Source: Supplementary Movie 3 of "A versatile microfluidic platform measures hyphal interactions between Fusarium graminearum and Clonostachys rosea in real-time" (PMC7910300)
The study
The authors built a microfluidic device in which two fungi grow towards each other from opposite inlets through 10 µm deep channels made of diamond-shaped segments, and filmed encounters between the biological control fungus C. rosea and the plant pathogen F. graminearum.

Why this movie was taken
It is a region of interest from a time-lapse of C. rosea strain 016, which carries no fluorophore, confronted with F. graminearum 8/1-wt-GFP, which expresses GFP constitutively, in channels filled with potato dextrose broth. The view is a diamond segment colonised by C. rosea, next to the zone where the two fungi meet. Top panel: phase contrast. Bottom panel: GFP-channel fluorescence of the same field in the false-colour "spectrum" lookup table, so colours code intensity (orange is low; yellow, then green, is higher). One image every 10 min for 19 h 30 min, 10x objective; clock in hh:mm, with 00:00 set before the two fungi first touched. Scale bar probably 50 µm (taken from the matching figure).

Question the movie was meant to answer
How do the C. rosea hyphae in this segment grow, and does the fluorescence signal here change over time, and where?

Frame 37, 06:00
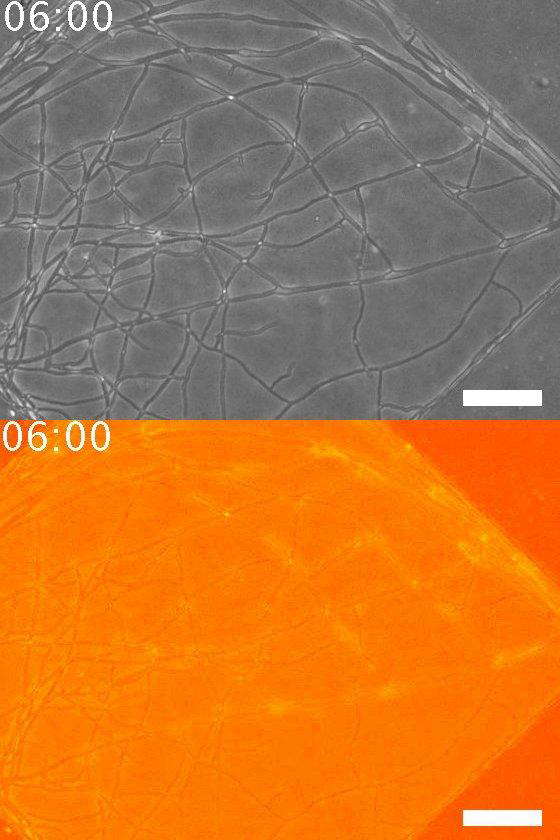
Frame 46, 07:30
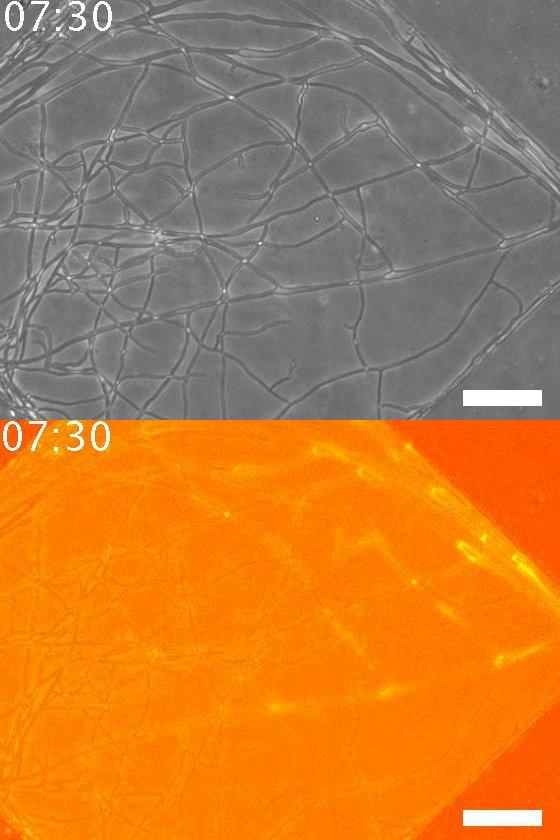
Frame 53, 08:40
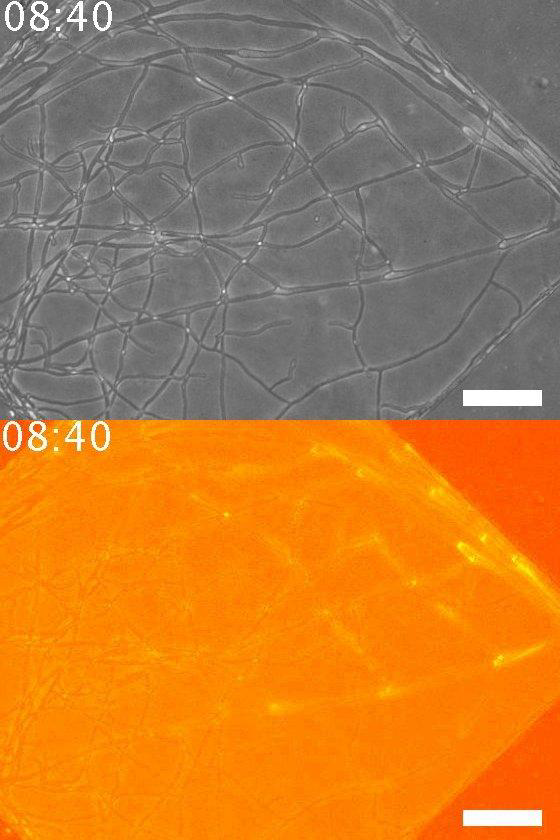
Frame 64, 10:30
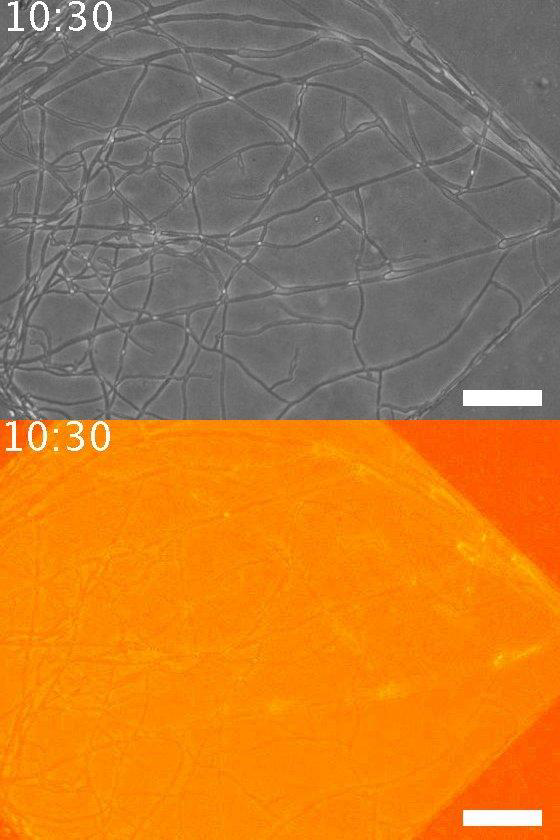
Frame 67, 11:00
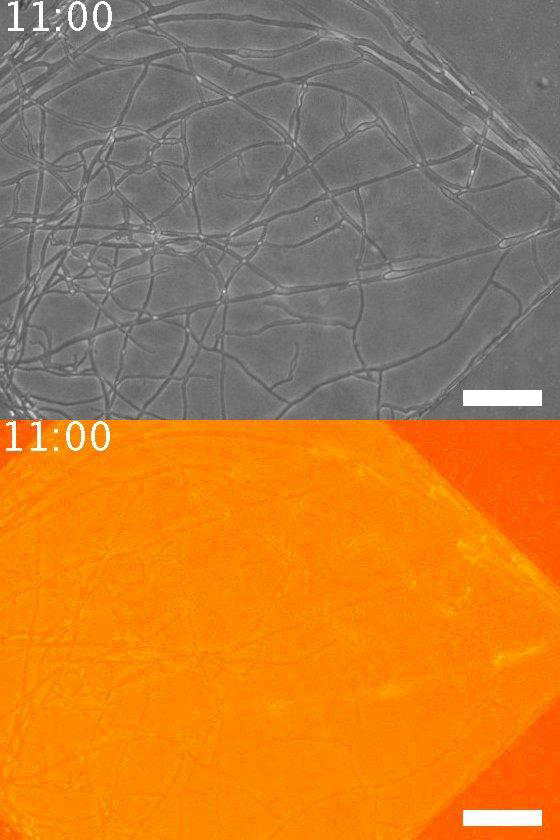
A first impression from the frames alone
GFP-channel signal in unlabelled C. rosea rises, fades and returns at the same sites. Seen: patches appear by about 05:00, peak near 08:00, are weak by 11:30, partly recover by 14:00 and strengthen from 14:50 at the same positions, ending brighter than the first peak. Illumination drift fits poorly because the area outside the channel stays flat and the broth follows a different time course. Established: strain 016 carries no fluorophore. Inference: fixed sites have a reversible capacity to gain or make a fluorescent product. This could be uptake then degradation or quenching of Fusarium GFP (for example in acidic vacuoles), reversible surface binding, or autofluorescence that follows compartment physiology. A one-way stain of dead cells would not fade and return so readily.

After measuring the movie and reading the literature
Unlabelled attacker fungus glows, fades, glows again
In one recording, threads of an unlabelled fungus attacking a green-fluorescent one light up, dim and light up again at the same places; the paper already states and plots this, and the cause is untested.

What is untested comes first. Nothing in these files identifies the fluorophore, places it inside or outside the hyphae, or shows an encounter with non-GFP Fusarium in the GFP channel. There is one recording.

Clonostachys rosea attacks Fusarium graminearum, and only Fusarium carries GFP. The first reader saw patches on C. rosea appear, fade and return at the same places. That is seen. Of 37 patches chosen on the first wave alone, 33 fell below half their peak and rose again, and 26 ended brighter than before; the same picker found none before contact. Ten fixed sites peaked at 7.8-8.0 h and reached a trough between 10.7 and 14.2 h; eight ended brighter, two did not. The second wave also lit new sites: 31 of 85 end-point patches had not lit earlier.

The obvious artefacts do not account for the cycle. The field is steady to half a pixel, patch width was about the same at both maxima, and signal summed over wide boxes cycled too. Fusarium hyphae in Movie 2, from the same recording, showed no matching dip. Broth kept rising for two to three hours after the patches began to fade. Phase contrast did change over these hours, so focus may have sharpened the 8 h spike.

The finding is not new. The paper says intensity 'increased and decreased, before it finally increased again', and Fig. 4b plots it with a flat control. The authors suggest transport of prey cytoplasm; the parts I read do not explain the dip.

The mechanism cannot be settled. Two Fusarium hyphae in this diamond lost most of their signal between 4 and 8 h, which suits released GFP feeding the first wave, but that link is inferred. No clear pulse precedes the second wave. No comparable glow is evident in C. rosea beside dsRed Fusarium, which counts weakly against general uptake of prey protein. Encounter-induced autofluorescence remains open, because the controls had no encounter. 'Reversible capacity' is therefore a wording and not a demonstrated property.

The first wave was stronger away from the prey. I first thought the second wave also began there, but among the 37 patches its onset did not depend on position, and the first onset was slightly later there. I dropped that claim. The strength bias may only reflect older or wider hyphae. Spectral imaging and a non-GFP Fusarium encounter would decide between prey GFP and autofluorescence.

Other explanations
1) Autofluorescence of C. rosea induced by the encounter or by compartment state: about 24%. For: strongest in rear, presumably older, wide segments; absent in the dsRed display, which uses another filter; controls lacked an encounter. Against: onset coincides with Fusarium loss of GFP and broth rise.
2) Surface binding, or GFP-bearing fluid trapped between hyphae and wall: about 13%. For: patches at junctions and wall bundles. Against: falls while broth rises; late signal fills whole hyphae and fine branches.
3) Focus, exposure, bleaching or lensing: about 5%. For: autofocus in 2 micrometre steps, simultaneous step at 7:30-8:00 at all ten sites, phase contrast changes. Against: constant width, cycling integrated signal, steady Fusarium reference, correlation with phase focus 0.06.
4) Staining of dead cells: about 3%. A single one-way stain would not fade and return; viability was not measured.

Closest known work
Nearest: PMC7910300 (opened), same recording and same rise, fall and rise; left as new is only the site-by-site count (33 of 37) and the position bias. PMC9225460 (opened in passages): GFP is in C. rosea itself, which penetrates Botrytis and absorbs nutrients; no transfer of a prey fluorophore or cycling in the passages read. PMC3004950 (abstract only): EGFP-labelled organelles taken into vacuoles in old basal cells of Aspergillus oryzae; own protein. PMC9991499, PMC11882455 (abstracts only): calcium signals and flows in fungal networks; different signals. Schmieder et al., cited by the source for trunk-hypha transport, was not returned by my searches.

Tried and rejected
Drift and repeats; illumination; defocus by four measures; following the broth; off-patch and pre-contact controls. A supply pulse for wave two: only a weak change. Earlier second onset at the rear: dropped after a check. Phase brightness as the driver: corner trunk and link fall in phase while fluorescence returns, and the phase-patch map correlation is only 0.2-0.4.

